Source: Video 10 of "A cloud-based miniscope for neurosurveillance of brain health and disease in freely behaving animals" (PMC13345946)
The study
The authors build a head-mounted miniscope that images neuronal activity and blood-related signals in freely behaving mice for 24 h or longer, and apply it to healthy, seizure and brain tumour mice.

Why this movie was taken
C57BL/6J mice with a 3-mm cranial window over sensorimotor cortex and virally delivered GCaMP6s (calcium sensor) received the GABA-A antagonist PTZ to induce a seizure; later seizures that arose without further injection were also recorded. Columns: one spontaneous seizure in mouse M1, two in mouse M2. Rows: NeuACT, neuronal calcium signal corrected for blood absorption (black to green, 0 to 35 z); ΔHbT, change in total haemoglobin, a measure of blood volume (grey, -50 dark to +30 µM bright); CBF, blood flow from laser speckle (blue to red, 0 to 500 a.u.); HbSAT, estimated blood oxygen saturation (blue to red, 30 to 100%). Stamps are every 5 s, -180 to 165 s; t = 0 is defined as peak NeuACT. Scale bar 500 µm.

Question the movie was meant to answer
How do neuronal activity, blood volume, blood flow and oxygenation change across the cortex around a spontaneous seizure, and do the three seizures look alike?

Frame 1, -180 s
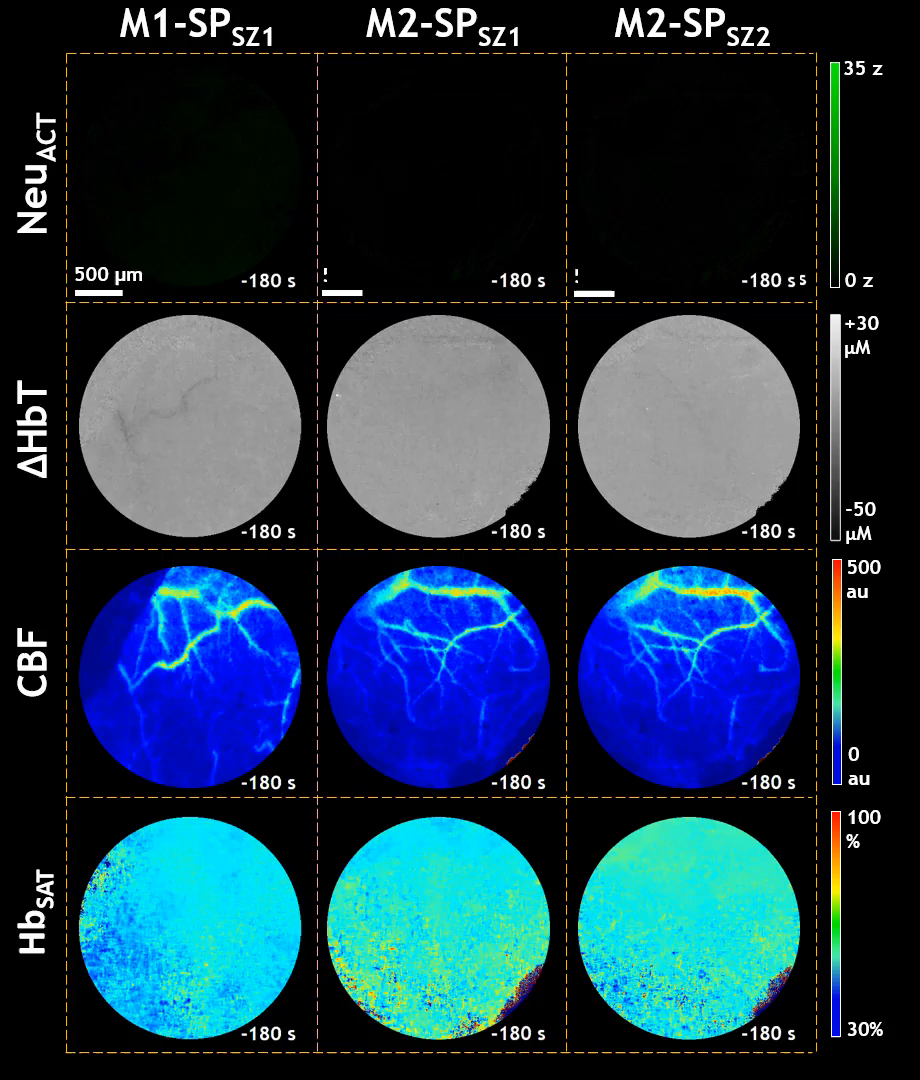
These windows look onto the surface of mouse sensorimotor cortex, where neurons carrying GCaMP6s lie beneath a branching bed of pial vessels. Normally, GABA-A inhibition keeps excitatory firing from spreading, and active neurons, astrocytes and interneurons signal arterioles to dilate, so that oxygen supply usually exceeds the added demand. PTZ had earlier blocked GABA-A receptors; these later seizures came without another dose, so the cortex probably stayed hyperexcitable. The test is whether vessels can keep up when a whole cortical field fires together.

Three minutes before peak activity, all three cortices are between seizures. NeuACT is near zero in M2 and only faintly raised across M1, too weak to call a seizure build-up. Blood volume sits close to its reference, apart from slightly less haemoglobin along one M1 vessel, perhaps mild vasomotor narrowing. Flow is fastest in the large surface vessels and low in the parenchyma between them, where capillary movement is slow. M2's largest vessel carries somewhat faster flow before its second seizure than its first, so the same cortex does not start from an identical vascular state. Saturation is mostly about 50-60%, plausible for mixed capillary and venous blood; the speckled margins are too noisy to interpret as local oxygen differences.

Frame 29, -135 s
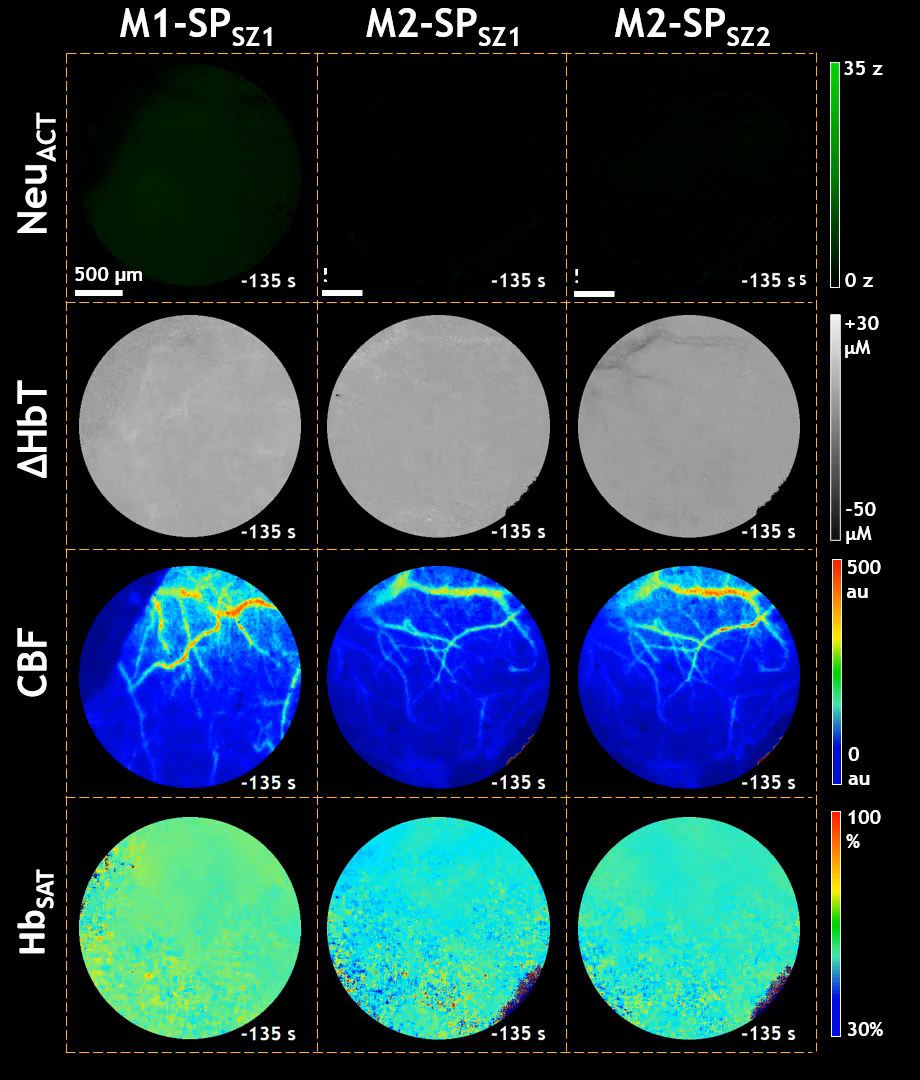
M1's cortex moves in and out of a mildly more active state, and its blood supply follows in brief surges, while M2's neurons stay near baseline. M1's NeuACT rises gently over nearly the whole window at -145 s, eases at -140 s and is higher again at -135 s, always a small fraction of the seizure scale, so neurons fire more over a broad area without one visible focus. Flow in pial vessels and nearby parenchyma rises about 40% above its usual level at -145 s and saturation climbs from about 55% to 65%; both drop back at -140 s, then return at -135 s. Total haemoglobin gains only 2-3 µM, so the extra oxygen comes more from faster delivery than from a large blood-volume gain. This fits neurovascular coupling, with arterioles probably dilating. It could be early preictal excitation, but arousal or movement in a freely behaving mouse could do the same.

M2's supply also fluctuates without visible firing: before its second seizure, flow jumps about 30% for one step at -165 s. Haemoglobin there later dips along one large vessel while flow is maintained, possibly vasomotion.

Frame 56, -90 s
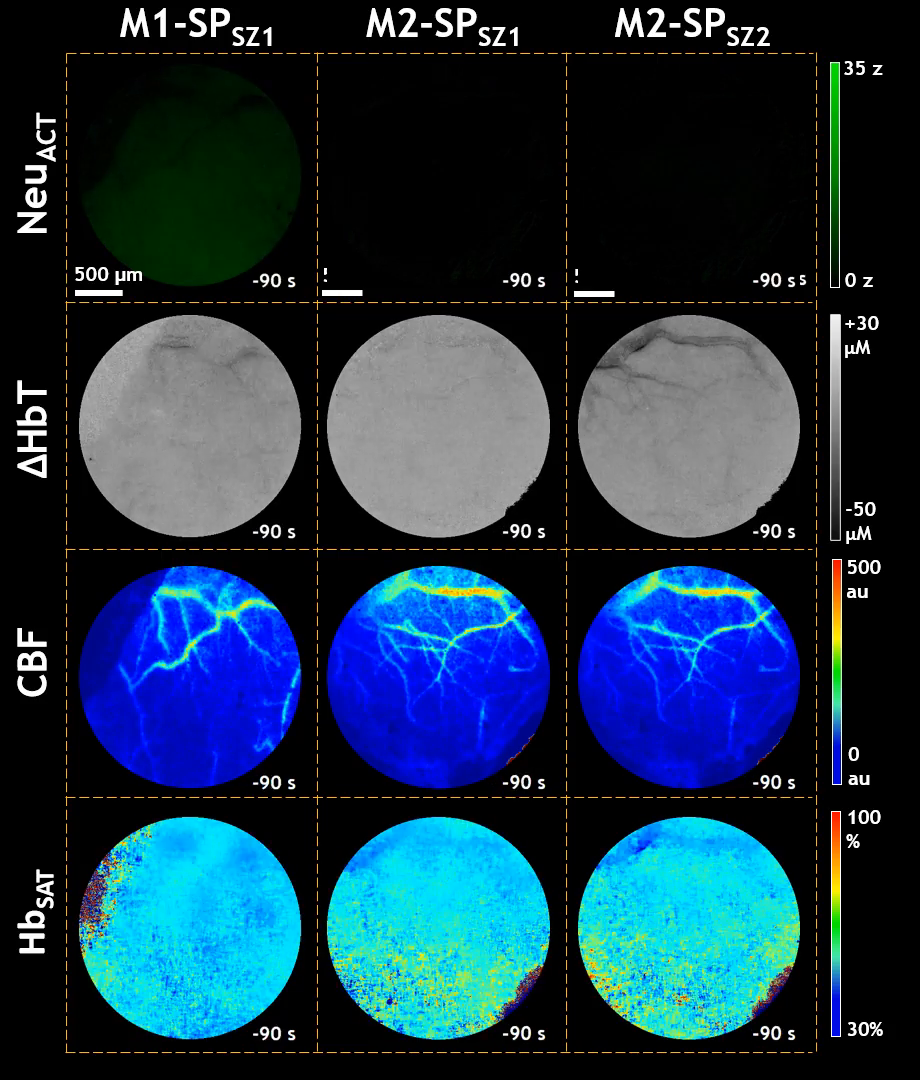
M1's cortex keeps swinging between better and poorer supply rather than building steadily toward the seizure. At -125 s flow and saturation surge, saturation to about 65%, and a branching surface vessel fills, although NeuACT is low. At -120 s flow and saturation fall back, saturation to about 51%, and at -115 s the vessel is full again, probably dilating. NeuACT then reaches its highest level so far at -105 s, with flow nearly 50% above usual, as neurovascular coupling would predict. By -90 s NeuACT remains mildly raised, yet flow is back at its usual level, upper vessels hold less haemoglobin and saturation is about 53%. Vascular tone therefore does not simply follow local firing; arousal, breathing or slow vasomotion probably contribute.

M2 shows the same mismatch before its first seizure: at -95 s its central branching vessel and tissue fill and saturation reaches about 65% with barely a trace of NeuACT, and all of this is gone by -90 s. Before its second seizure, the haemoglobin dip along the large vessel vanishes and then returns more strongly, while flow stays near its usual level. This recurrence supports vasomotion, though not specifically a preictal change.

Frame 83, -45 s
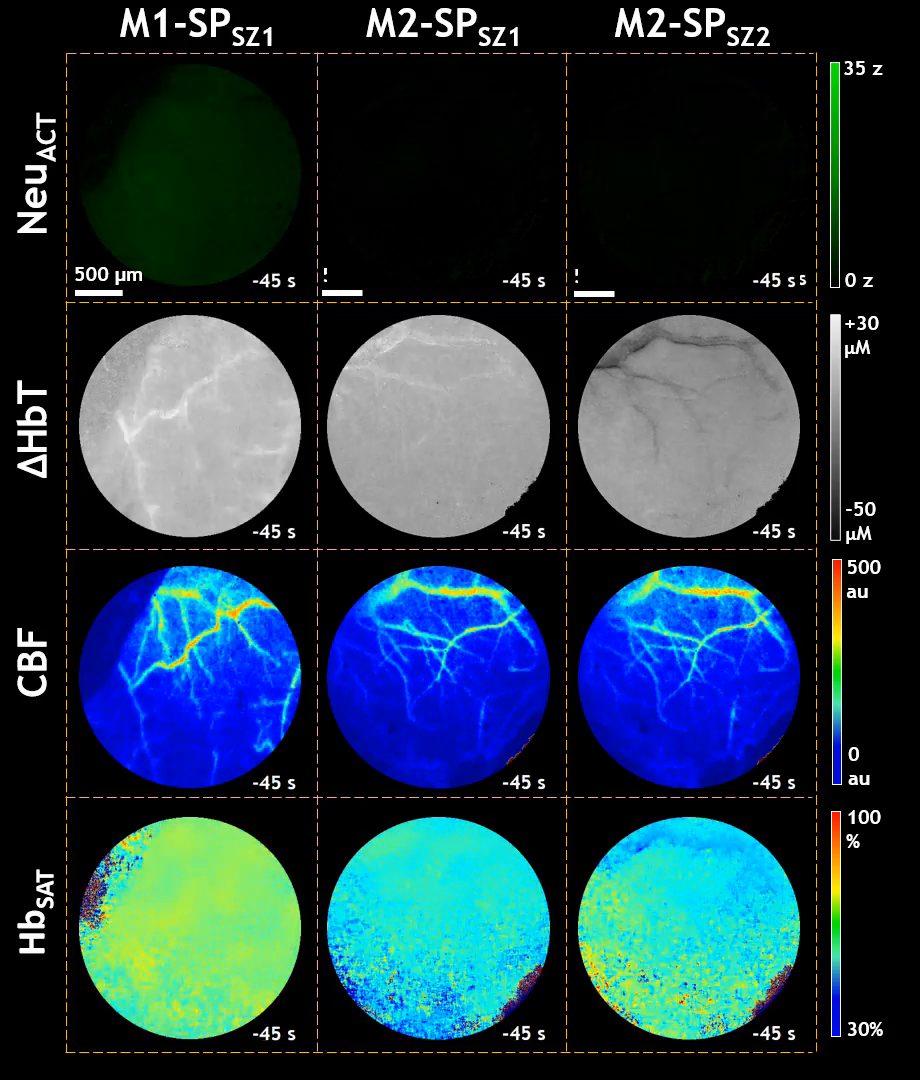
M1's cortex ends this interval with its largest blood-volume gain so far, although its neurons are still far from seizing. Supply first failed to keep its level: after a brief recovery at -85 to -80 s, NeuACT faded and saturation sank to about 51% by -75 to -70 s. NeuACT, flow and saturation then recovered by -60 s. At -45 s the branching surface vessel holds clearly more haemoglobin, flow along it is faster, the field gains about 9 µM and saturation reaches about 66%, no higher than in the earlier surges. Upstream arterioles are probably dilating. Because NeuACT is no higher than in earlier bouts, arousal or another systemic drive may add to local neurovascular coupling.

M2 shows only short-lived surges. Before its second seizure, the vessel's haemoglobin dip nearly clears at -75 and -55 s as flow and saturation rise, then returns; NeuACT rises faintly at -55 s. This link to supply and weak activity makes purely local vasomotion less convincing than I suggested earlier. Neither M2 recording shows a sustained preictal build-up.

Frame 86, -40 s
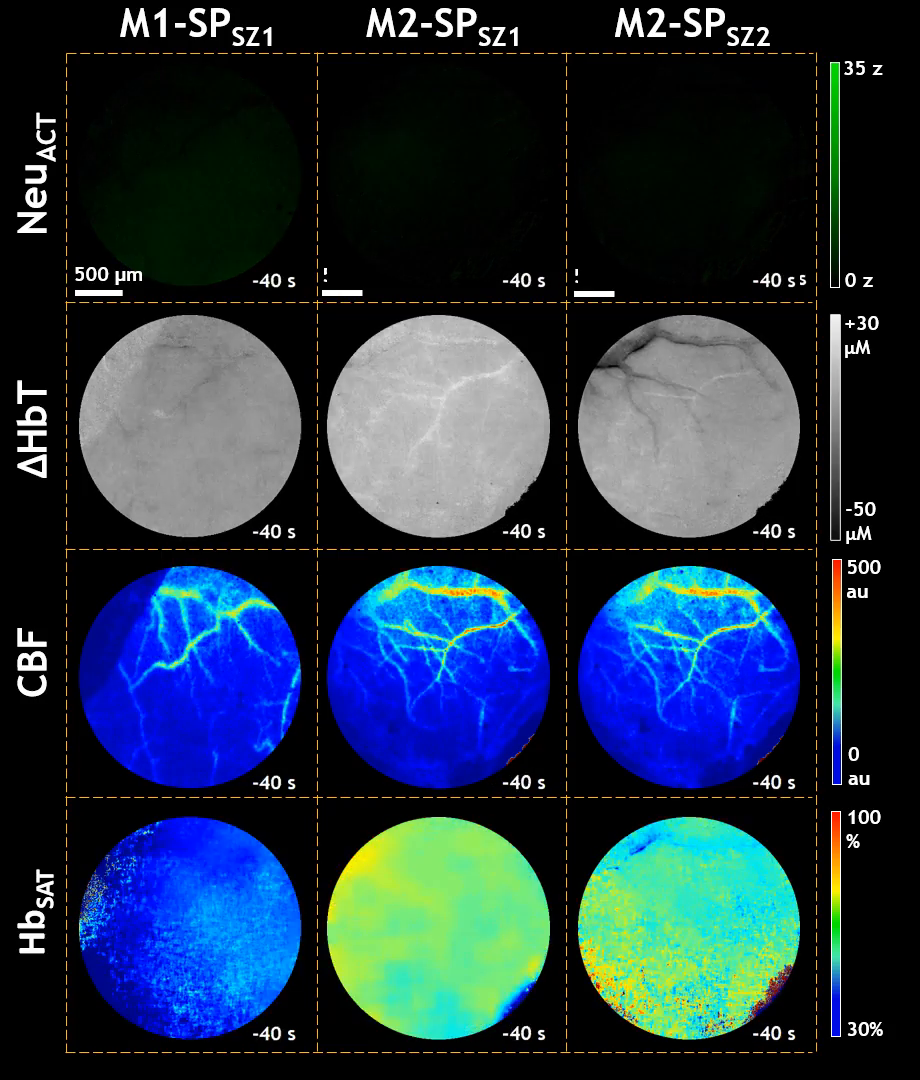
M1's cortex loses its oversupply within one 5-s step, so the surge at -45 s was another swing rather than a lasting preictal rise. NeuACT fades, flow slows in the branching surface vessel and surrounding tissue, their extra haemoglobin disappears, and saturation plunges from nearly 70% to about 35-45%. Arterioles have probably constricted. Because firing fell too, greater neuronal demand is an unlikely cause; the modest slowing may not account for so large a desaturation, so a breathing or other systemic change could contribute.

M2 goes the opposite way before its first seizure: the central branching vessel fills, flow quickens and saturation rises from about 50% to 60-65%, with only a trace of NeuACT. This fits upstream dilation, from weak activity or arousal.

Before M2's second seizure, a branch of that central vessel gains some blood while the large vessel stays depleted. The two probably belong to different vascular compartments, perhaps artery and vein. None of the three cortices is seizing yet.

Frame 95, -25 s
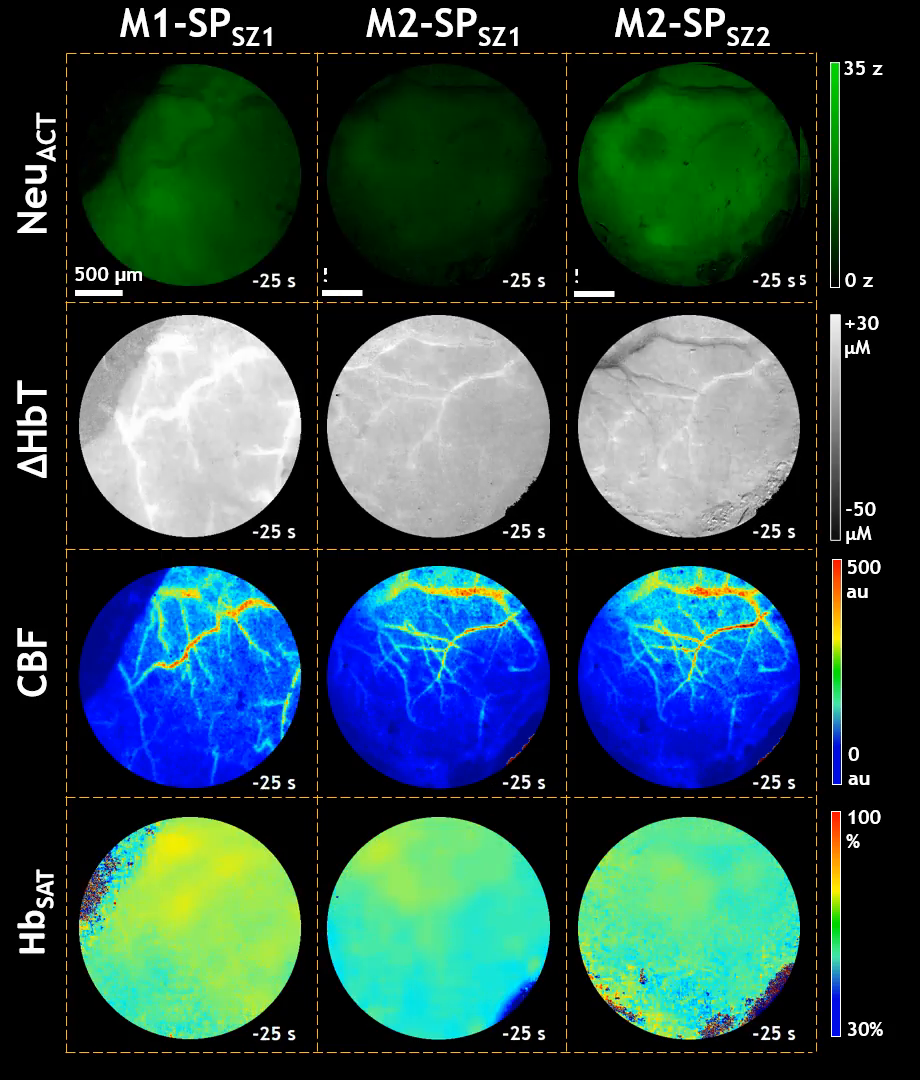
All three cortices now enter a broad rise in excitation, and blood supply still keeps pace. M2's second seizure leads: NeuACT climbs at -30 s, brightest in a few patches, and spreads to nearly the whole window by -25 s. M1 jumps between -30 and -25 s, while M2's first seizure reaches only a weak, diffuse rise. Weakened inhibition probably lets recurrent excitation recruit the field.

M1's vessels respond most: the surface branches and tissue between them fill with blood, flow quickens and saturation rises to about 65%, consistent with strong arteriolar dilation. M2's second seizure has comparable or stronger NeuACT but a much smaller blood-volume gain, so blood volume does not scale simply with firing. Its large vessel remains relatively depleted, though tissue movement may distort fine edges there.

Before M2's first seizure, the earlier surge vanishes at -35 s; the large vessel fills at -30 s and the central branch by -25 s, supporting separate vascular compartments.

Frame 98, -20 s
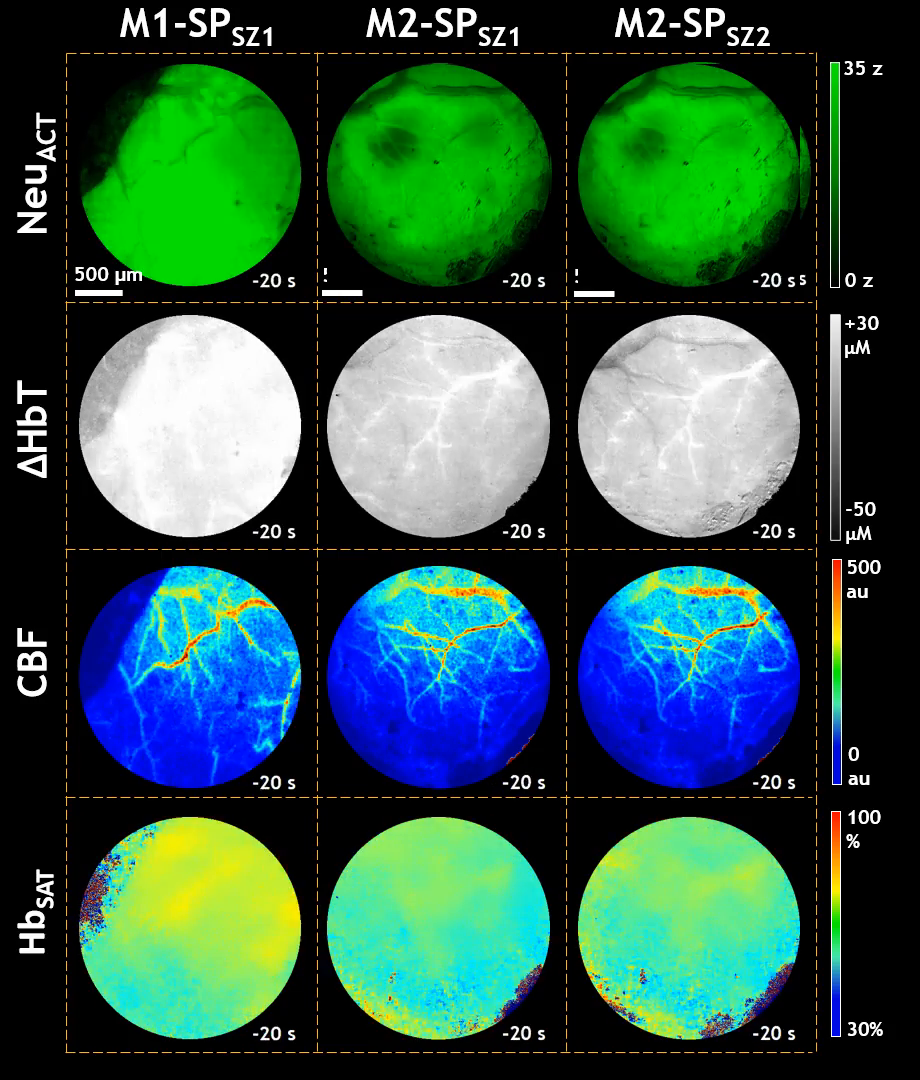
All three cortices are now in intense, field-wide firing, and M2's first seizure has caught up with its second. Within one 5-s step its NeuACT leaps from weak to strong activity across nearly the whole window, probably because recurrent excitation escapes weakened inhibition; recruitment is too fast to show a direction of spread. The same patch lags in both M2 seizures. It rose about as much as its surroundings at first onset and now reaches only about half to 60% of their level, so low GCaMP6s expression alone fits poorly; local inhibition or indicator saturation could limit it. M1 is stronger still, reaching the display limit over its lower and central cortex.

Vessels respond, but unevenly. Blood volume in M1 approaches its display limit in tissue as well as vessels, while flow gains little, so dilation has probably reached the capillary or venous bed. Saturation is about 70% in the better-perfused upper cortex but nearer 60% in the lower cortex on one side, where firing is intense and flow slow: possibly the first local mismatch. In both M2 seizures the central branching vessel stands out against the large vessel, consistent with arterial dilation upstream, and saturation is about 60-65%.

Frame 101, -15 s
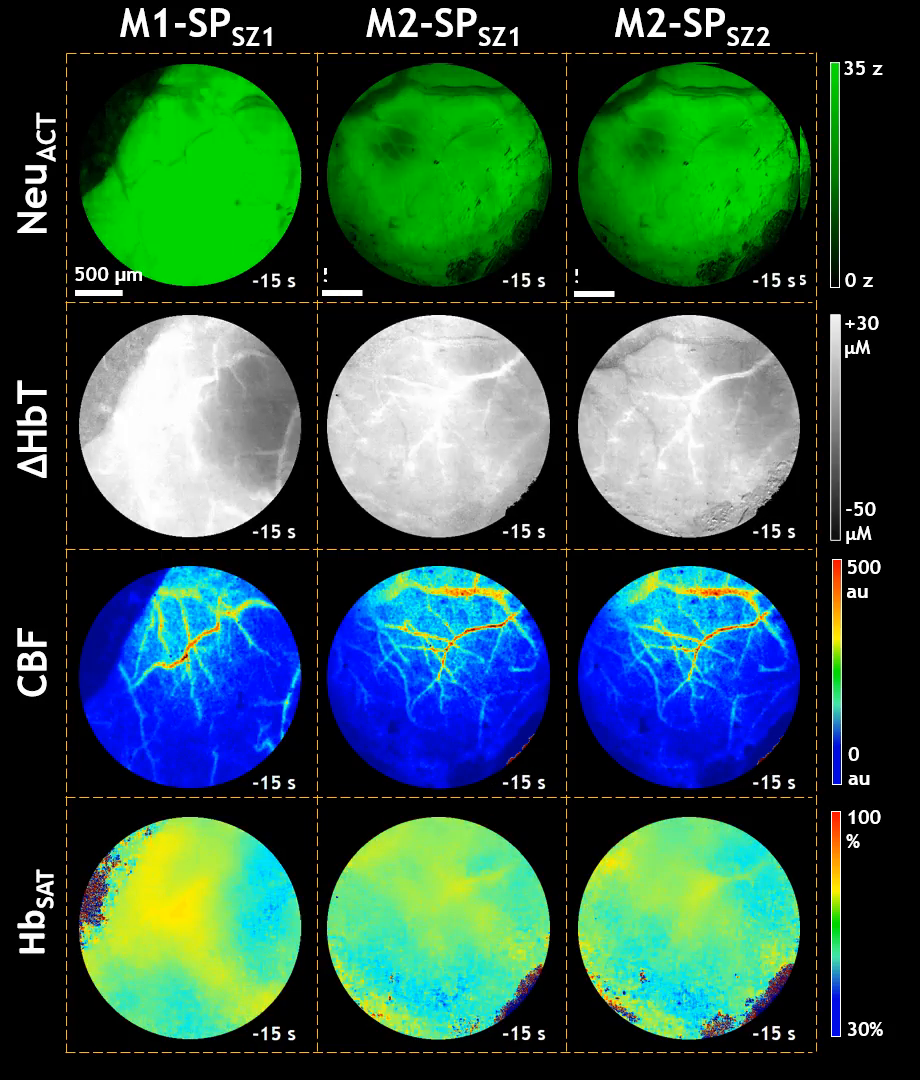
Vessels in part of each cortex now stop supporting the firing. In M1, NeuACT reaches the display limit almost everywhere, yet tissue along one side of the window goes from strongly blood-filled to below reference across a sharp boundary. Flow falls in nearby surface vessels, and saturation drops from about 70% to 60%, lower toward the edge, while the central cortex stays blood-filled and near 70%. NeuACT rose in this very zone, so falling demand cannot explain the loss. Surface vessels there stand out against the depleted tissue, suggesting constriction of penetrating arterioles or emptying of capillaries.

M2's cortex keeps strong, field-wide firing and develops a weaker version on the same side: clear in the second seizure, with slightly lower saturation, and faint in the first, where central tissue fills further.

A constriction front linked to spreading depolarization is a candidate. Reaching about 0.6 mm into M1's window in one 5-s step would mean roughly 7 mm/min if it entered from that edge, within the 2-9 mm/min reported for such waves (PMC5602748), but no travel is visible yet. Seizure-driven constriction is the alternative: electroshock seizures in awake mice constrict penetrating arterioles within about 10 s (PMC7566700).

